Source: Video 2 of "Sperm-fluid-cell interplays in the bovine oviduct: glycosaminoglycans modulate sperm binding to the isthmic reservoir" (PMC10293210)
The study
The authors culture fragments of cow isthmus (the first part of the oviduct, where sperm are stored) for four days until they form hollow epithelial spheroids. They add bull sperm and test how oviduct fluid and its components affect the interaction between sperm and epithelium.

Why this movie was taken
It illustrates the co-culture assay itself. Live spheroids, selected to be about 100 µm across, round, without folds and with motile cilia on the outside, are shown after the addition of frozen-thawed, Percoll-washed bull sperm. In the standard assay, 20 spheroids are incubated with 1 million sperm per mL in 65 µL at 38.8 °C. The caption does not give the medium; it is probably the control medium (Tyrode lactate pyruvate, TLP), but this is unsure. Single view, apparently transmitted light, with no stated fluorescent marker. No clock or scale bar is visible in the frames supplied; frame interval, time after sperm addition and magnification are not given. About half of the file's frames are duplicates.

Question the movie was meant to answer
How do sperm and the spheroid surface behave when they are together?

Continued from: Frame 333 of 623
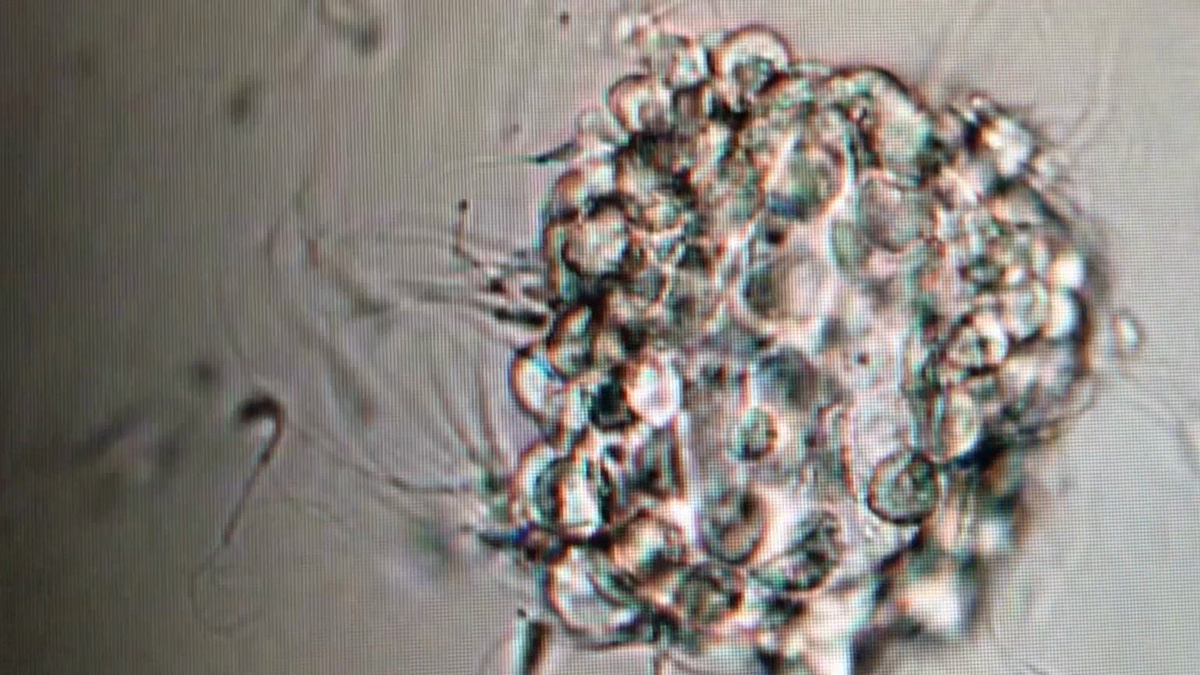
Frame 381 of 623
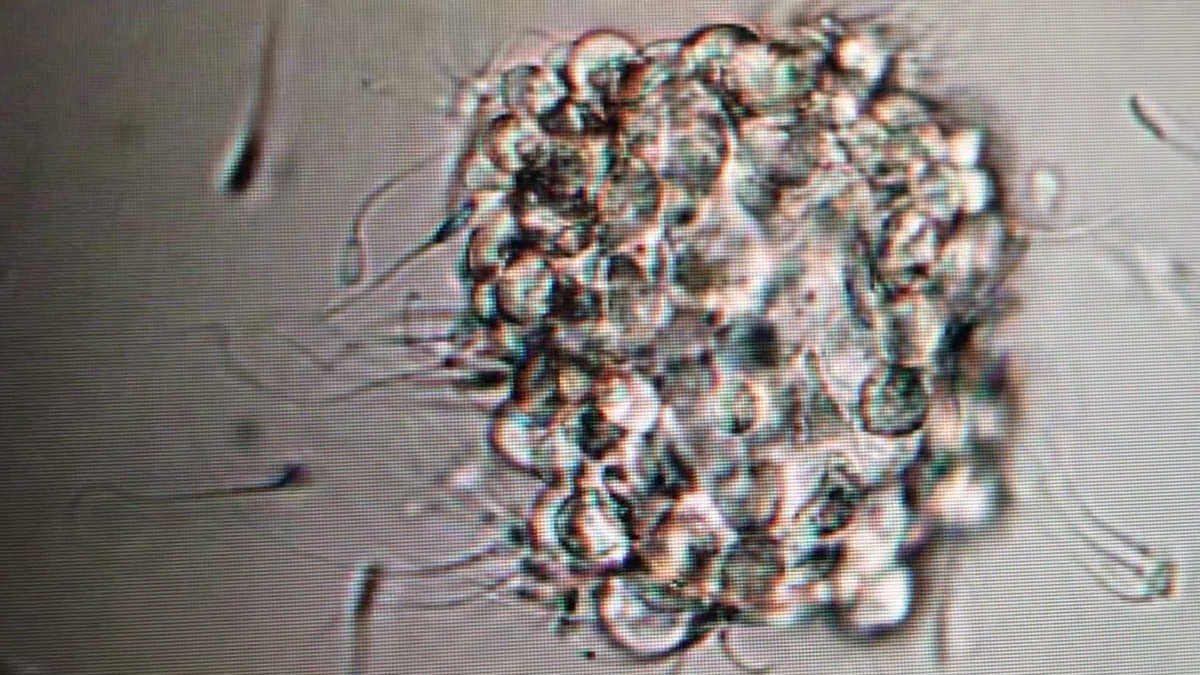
The head-outward cluster that left view long ago returns still attached. On the flank opposite the tufts, its flagella and then its joined heads reappear beside the same epithelial cells, within roughly 10 µm of their earlier place. The spheroid turned about 85 degrees while the heads were out of sight, so the tether has probably held throughout. A pale, head-like body higher on that flank also rides round just off the surface.

The sperm high on the other flank looks securely bound by its head. The spheroid turns about another 20 degrees, near its recent pace, and this sperm swings round with it, its narrow dark head still against the epithelium and its flagellum outward. Both main tufts also stay rooted beside the same rim cells while their flagella bend, so torque and beating have not broken these contacts.

A free sperm passes this bound one without being caught. It swims steadily head-first along the flank, its head changing from dark and narrow to a pale paddle as it probably rolls. Other swimmers follow or arrive from below, so encounters continue without clear new binding. The formerly curved-flagellum sperm pivots to face the epithelium and straightens its tail, but gains little ground; turning alone is no evidence of attraction.

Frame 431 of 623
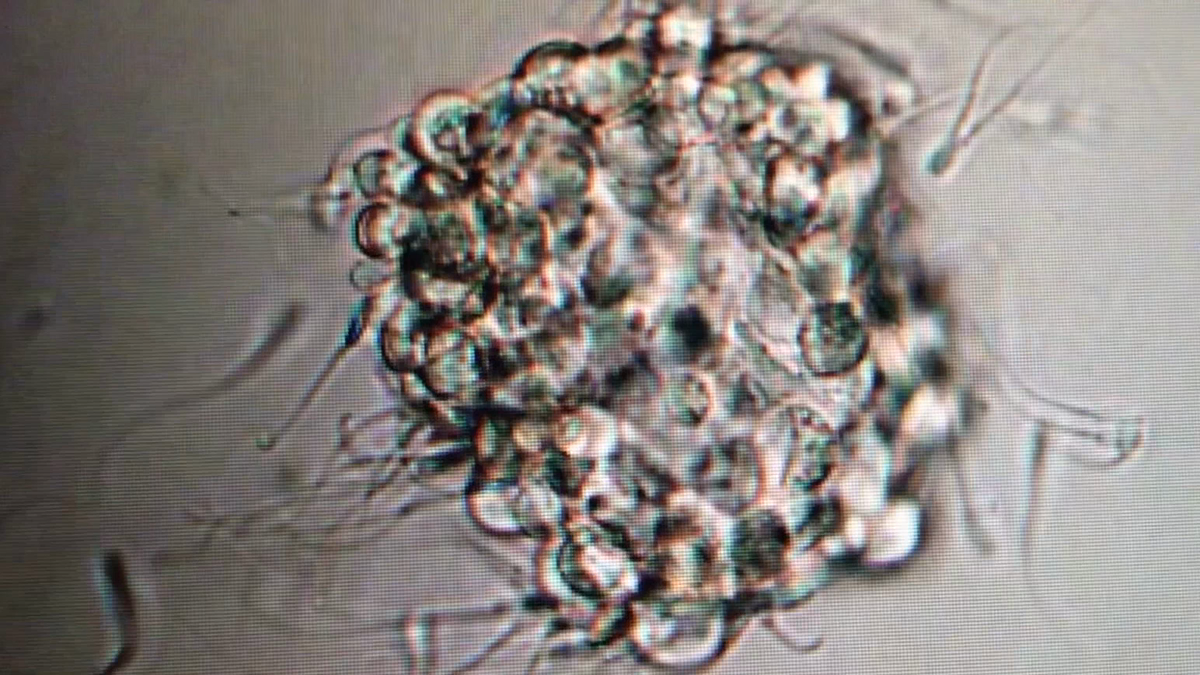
Tethering by the tail now looks like a real, lasting condition alongside head binding. As the spheroid turns about another 20 degrees at its usual pace, the joined sperm on the flank opposite the tufts keep their heads outward and swing round by nearly the same angle. Two necks lie side by side and a further flagellum arches over them, so this is at least two sperm, probably three. The cluster switches between an open fan and a thin, dark edge, so it probably rolls and beats without freeing itself.

The single head-outward sperm is visible again beside it, near its earlier cells. The pale, head-like body higher on that flank also travels with the surface. Mucus or entangled flagella could hold them all, and sperm stuck together by their heads might be hindered from binding the epithelium by the head.

The head-bound sperm and both tufts remain rooted beside the same epithelial cells. Farther along the rim, a fine projection rides with them too, probably another sperm flagellum. Free swimmers still behave differently: one runs past the tufts and leaves, while another approaches the opposite flank head-first but has not clearly made contact. The formerly curved-flagellum sperm bends sharply and then apparently moves outward, supporting the earlier caution that facing the epithelium was not attraction.

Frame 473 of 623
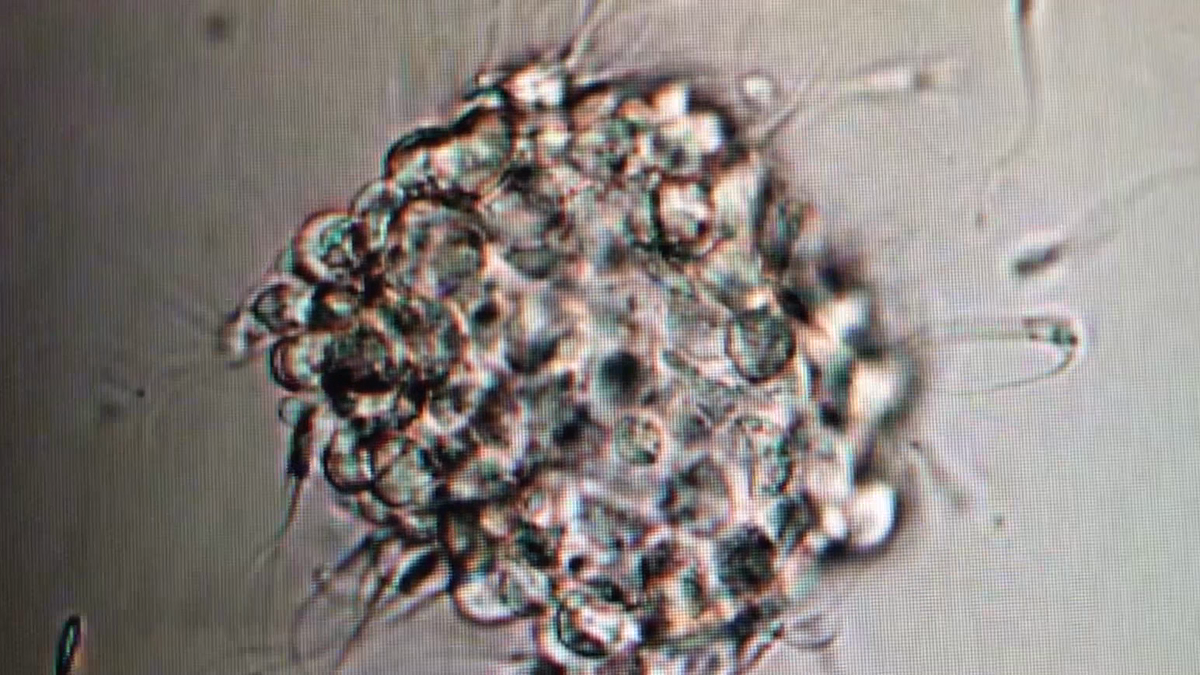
The tail-tethered sperm on the flank opposite the tufts are still held as the epithelium turns about another 15 degrees, at its recent pace. The joined cluster swings to and fro and repeatedly rolls from an open fan to a narrow profile, yet keeps its place beside the same cells, so its members are probably beating against a tether. The single head-outward sperm stays next to it. Higher up, the pale body is now clearly a sperm head: it is about as long as a bull sperm head should be if the spheroid is near 100 µm, and its flagellum runs back to the rim. Mucus or tail entanglement remains a guess.

Head-first binding also persists. The single bound sperm keeps its head at the same cells while pivoting slightly more than the surface, and dark, narrow heads now show at the roots of a tuft.

The sperm that had been approaching the opposite flank is no longer there and did not visibly bind. One swimmer departs head-first; another approaches without contact. The formerly curved-flagellum sperm mostly shares the spheroid's drift, so its earlier outward progress has not continued.

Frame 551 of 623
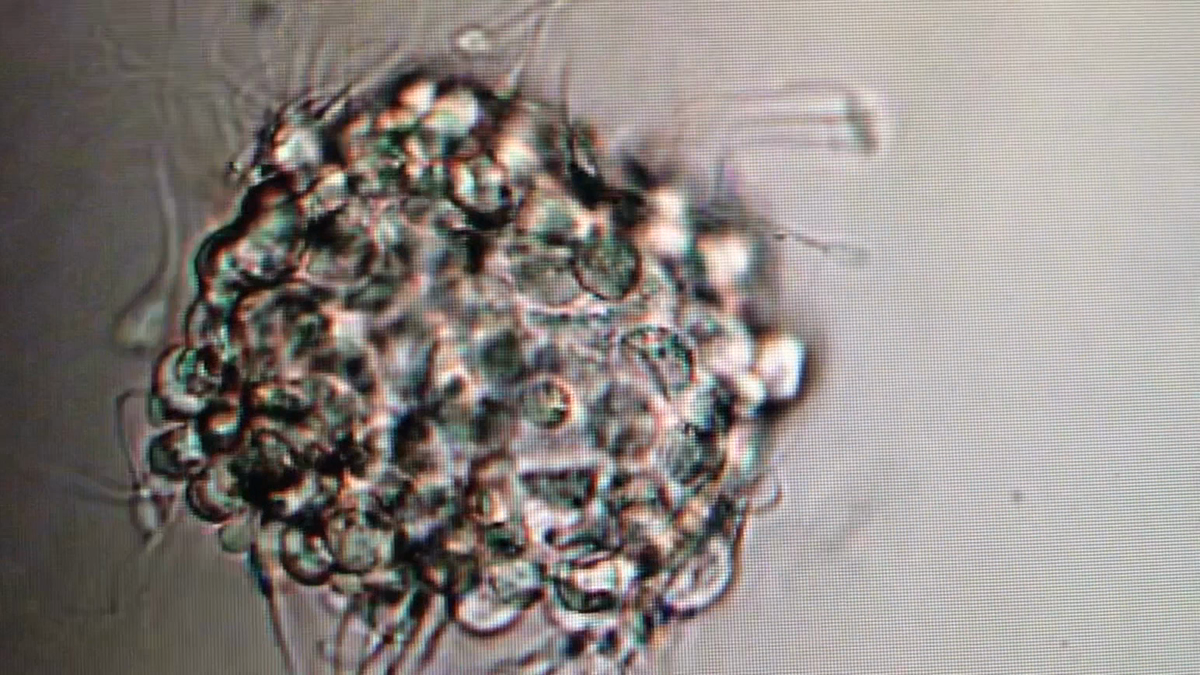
Tail tethering at several sites withstands sustained turning. The spheroid turns about another 27 degrees, and on the flank opposite the tufts, the joined cluster and the finer head-outward sperm near it swing round by about the same angle. The finer sperm was already beside these cells when the interval began; it now simply shows more clearly. The cluster's arching flagellum opens and tightens repeatedly, so these sperm probably keep beating without freeing themselves. The uppermost tethered sperm is carried out of view, which is not release.

The single head-bound sperm and the tufts stay with their cells. The fine projections on the upper rim now look more like flagella: if the spheroid is near 100 µm, many exceed 15 µm, too long for typical oviduct cilia, though focus may have revealed them.

Contact still need not mean capture. The sperm approaching the opposite flank apparently reaches it, lingers and then disappears. Another now runs head-first along the upper flank, its head probably rolling from dark to pale, without yet attaching.

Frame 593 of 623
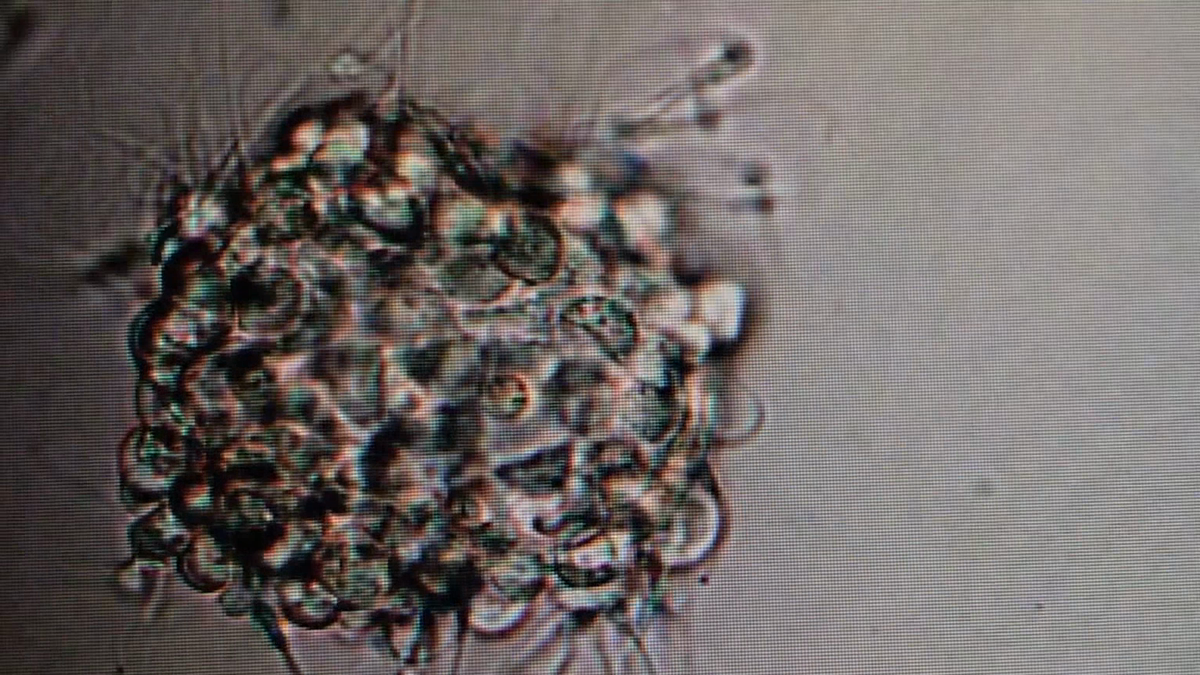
Tethered sperm may now be helping to catch newcomers. A free sperm swims in head-first from open medium, flagellum trailing, toward the flank with the tail-tethered cells. A dark head then lies just beside the joined cluster, where its track leads. It is probably this arrival, but one appearance cannot show entanglement or capture.

The cluster narrows, opens into a loop and narrows again while its heads swing round with the surface, so its tether still holds against a probable beat. Below it, two dark ends now mark the finer head-outward sperm's site, either a second cell or one head seen with its midpiece.

The spheroid turns about another 13 degrees at its recent pace, with interior cells keeping their neighbours through passing defocus. Sperm along the lower rim stay rooted, and the long projections above travel with the epithelium, consistent with bound flagella. Another swimmer has just reached the neighbourhood of those projections, without demonstrated binding; the earlier flank runner leaves its place without attaching there.

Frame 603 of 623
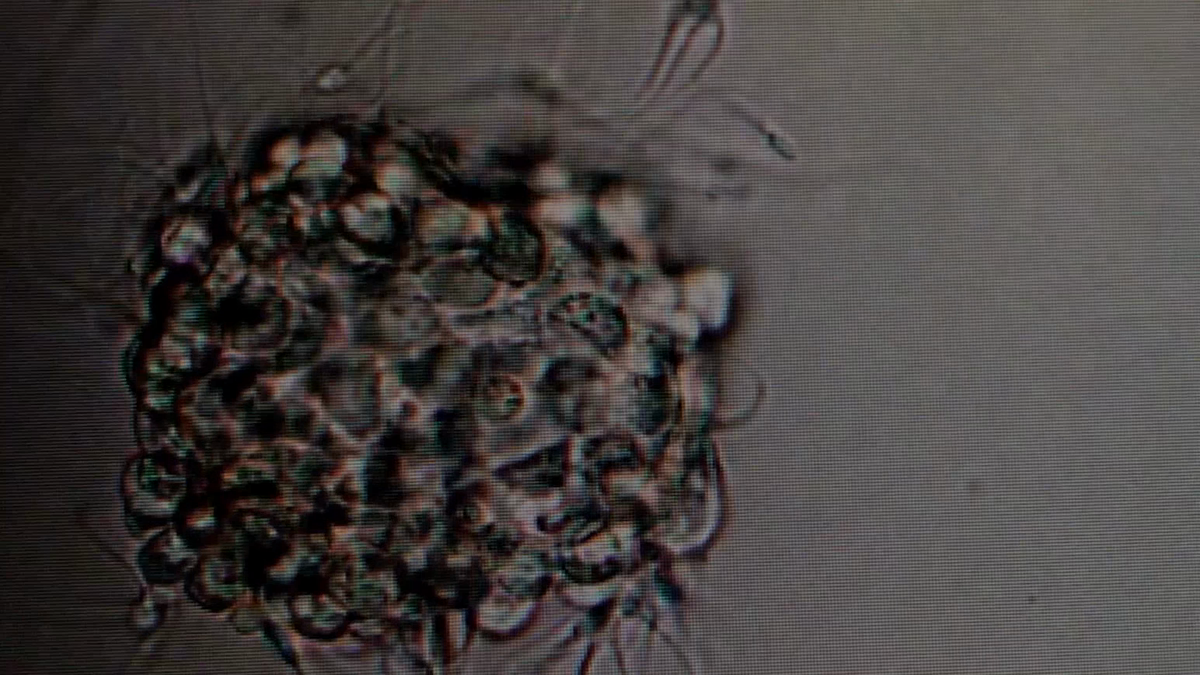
The tail tether behaves like a flexible pivot. The joined cluster swings through roughly 20-30 degrees around its anchorage and opens into a fan of three flagella, while the spheroid itself turns only about 4 degrees, in the same direction as before. Beating flagella pulling against mucus or entangled tails could do this, whereas simple riding with the epithelium could not. Only one new image falls in this interval, overlapping the last one partway through, so the abruptness of the swing and the passing blur of the interior cells are not biological readings.

The dark head beside the cluster is no longer distinct, weakening my suggestion that tethered sperm caught a newcomer. A sharply defined sperm now lies farther out, head away from the epithelium and flagellum trailing back toward the tethered group. It is probably that arrival or another free cell, because faint outlines remain at the finer tethered sperm's own site. Whether it is moving cannot yet be judged.

The swimmer near the upper projections also disappears without visible binding, while sperm along the lower rim stay rooted beside the same cells.

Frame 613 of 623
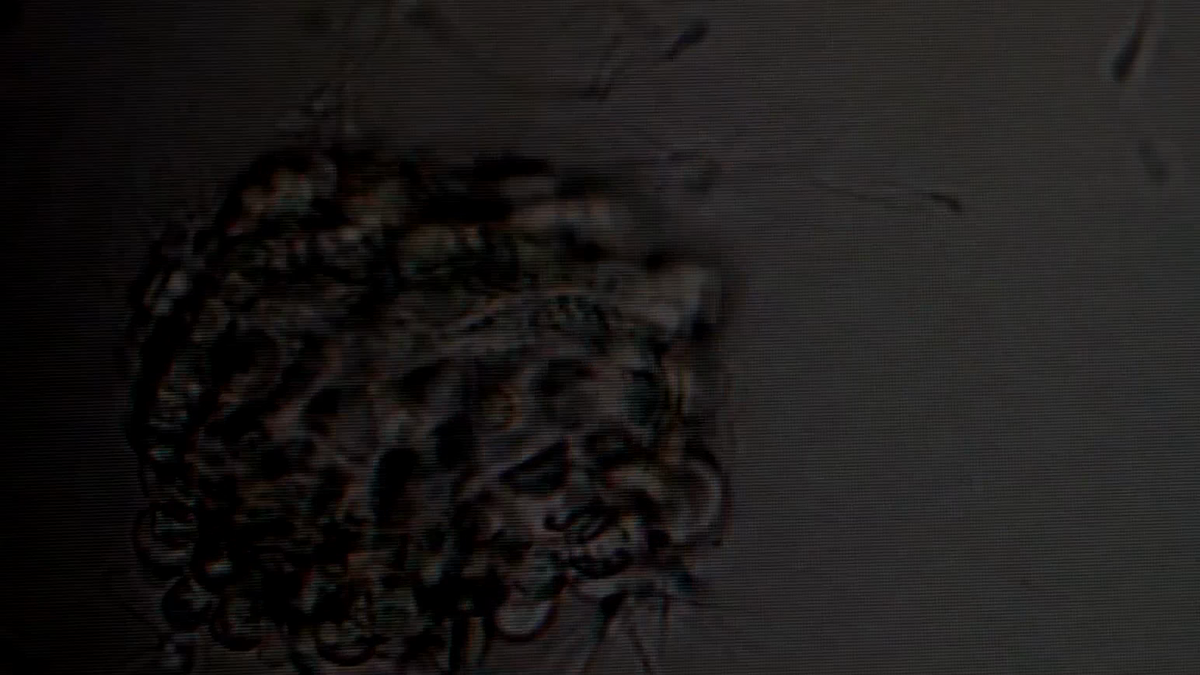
A sperm is now swimming away from the flank. The sharply defined sperm lying beyond the tail-tethered group moves progressively farther from the epithelium, head leading and flagellum trailing. If the spheroid is about 100 µm across, it covers roughly 30 µm. Its head turns from a pale paddle to a dark, narrow profile, as expected if it rolls while swimming. Whether it had ever been tethered remains unknown, so this need not be an escape.

The joined cluster stays at its own site with its heads outward. It turns to a dark, narrow profile, and a flagellum runs from it back along the flank, so its tether appears to hold. Near the finer tethered sperm, another sperm now shows its head close to the rim and its flagellum out in the medium, perhaps a visitor. Another comes in from open medium, apparently passing the spheroid without contact.

The epithelium turns on by roughly 7 degrees as a coherent ball, and flagella remain rooted along its lower rim. Their faintness reflects the movie's fade-out, not detachment.

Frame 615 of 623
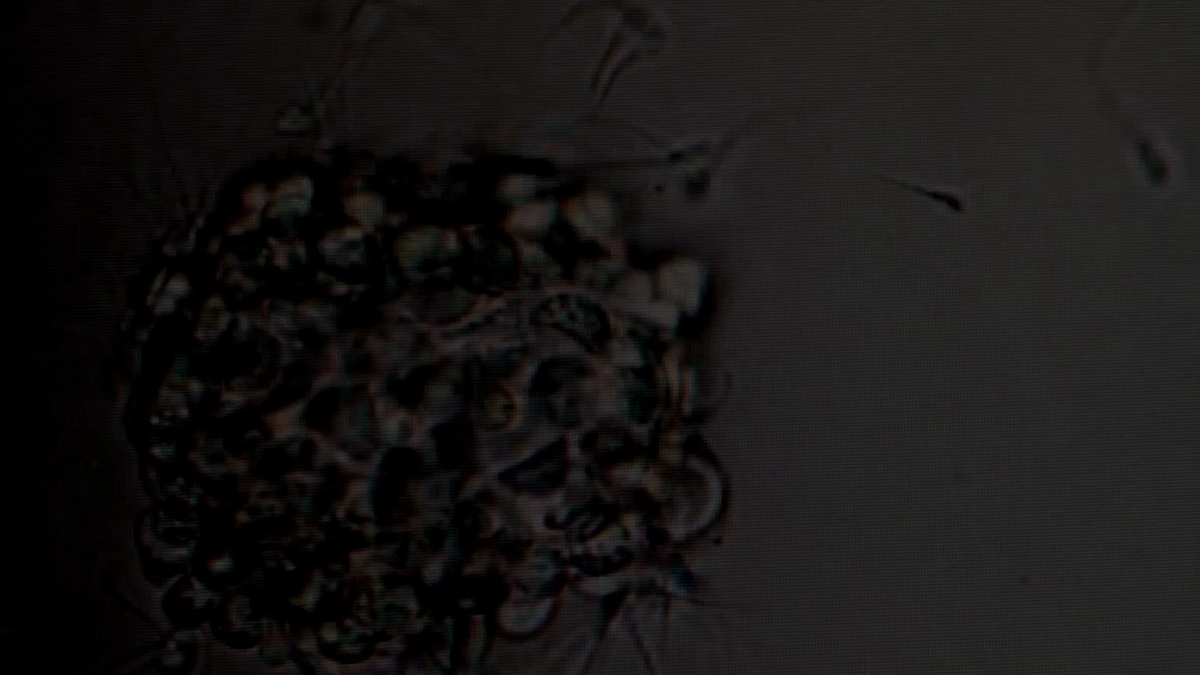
The epithelium shows no measurable turn, because almost no new time passes: the last view was two overlapped images, and only the later one remains. The tail-tethered groups become easier to read. The joined cluster again shows pale heads outward with two flagella running back from it, still beside its own cells, so its tether has lasted to the end of the visible movie.

Closer to the flank, at the finer tethered sperm's site, two separate dark ends lie side by side. One has a flagellum running back to the epithelial rim, while the other's flagellum points out into the medium. This favours two sperm meeting or tangled together rather than one bent cell, although a head and midpiece remain possible.

The sperm that was swimming away and the one passing at a distance both keep their headings, the distant one without turning toward the epithelium; any further advance cannot be judged here.

The interior cells' sharper outlines reflect clearing of overlapped images, not a cellular response. Flagella still fan from the same cells on the lower rim, consistent with lasting attachment.

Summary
The isthmic epithelium presents its normally luminal, apical face outward, so sperm can meet it from the medium. Three behaviours coexist. Some sperm are rooted in tufts at frame 1, heads at the epithelial cells and flagella outward, and flagella remain rooted at the same cells near the end. A single sperm, probably head-bound, keeps the same spot from frame 1 through 603. Others stay beside the epithelium with their heads outward, apparently held by the tail: a cluster of at least two joined sperm (frames 7–165 and, after an absence from view, 359–617), a single sperm near it, and a blurred one farther along. Many swim past or leave, as in frames 227–277 and 333–381.

The spheroid turns as a coherent ball, in one direction, by roughly 255 degrees over frames 1–613. Spheroids in the authors' sperm-free movie also turn, which they attribute to cilia, so cilia are the likely motor here. Bound flagella keep changing curvature, so attachment does not abolish movement. Other work links head binding to seminal-plasma BSP proteins recognising epithelial annexins (PMC12278443); no molecule is visible here. Elapsed time is unknown, and a new image appears only about every eighth frame, so beating is undersampled.

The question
The movie answers partly. Sperm bind locally and lastingly, probably by the head, and move with the epithelium as it turns (frames 1, 79, 227, 333, 551). Other sperm are probably tethered by the tail at fixed sites almost throughout (frames 7–617), while many encounters end without capture (frames 205, 381, 551). One visitor seemed to slide along the rim rather than anchor (frames 119–157). The spheroid behaves as a moving partner, keeping its cells together.

The movie cannot give binding rates, because the main tufts exist from the start and no complete binding event is certain. Nor can it resolve ciliary beating, identify receptors or acrosome state, or test oviduct fluid: it shows one spheroid without a matched comparison, and focus, magnification and field change.

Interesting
Tail tethering of joined sperm: the head-outward cluster kept one site on the epithelium through most of the 255-degree turn while its flagella changed shape. Bull sperm agglutinate head to head even without inducers (PMC7463926), which might keep their heads from the epithelium while mucus or entangled tails hold them. Such sperm could inflate attachment counts. I am confident of the lasting tether, not its cause. Stain heads and mucins, then compare release after mucus-degrading enzymes, blocked head binding or blocked agglutination.

Persistent rotation: the spheroid turned about 3–3.5 degrees between successive distinct images, nearly steadily; apparent changes in pace between notes mostly reflect how many new images each interval held. Rotation could sweep its surface past sperm and alter encounters. Cilia suffice without sperm, but whether sperm change the speed is open; in oviduct tissue, sperm binding raised ciliary beat frequency (PMC7536416). Track the same spheroids before and after adding motile or immotile sperm, and with ciliary beating inhibited.

Clustered binding: head-bound sperm formed tufts, leaving neighbouring rim sparsely occupied (frames 1, 227, 333). Receptive ciliated patches, or bound sperm trapping others, could explain this. Clustering is moderately certain, since focus hides much of the surface. Map labelled sperm in three dimensions against ciliated-cell and fucose-glycan markers, and test whether clusters persist at low sperm density.

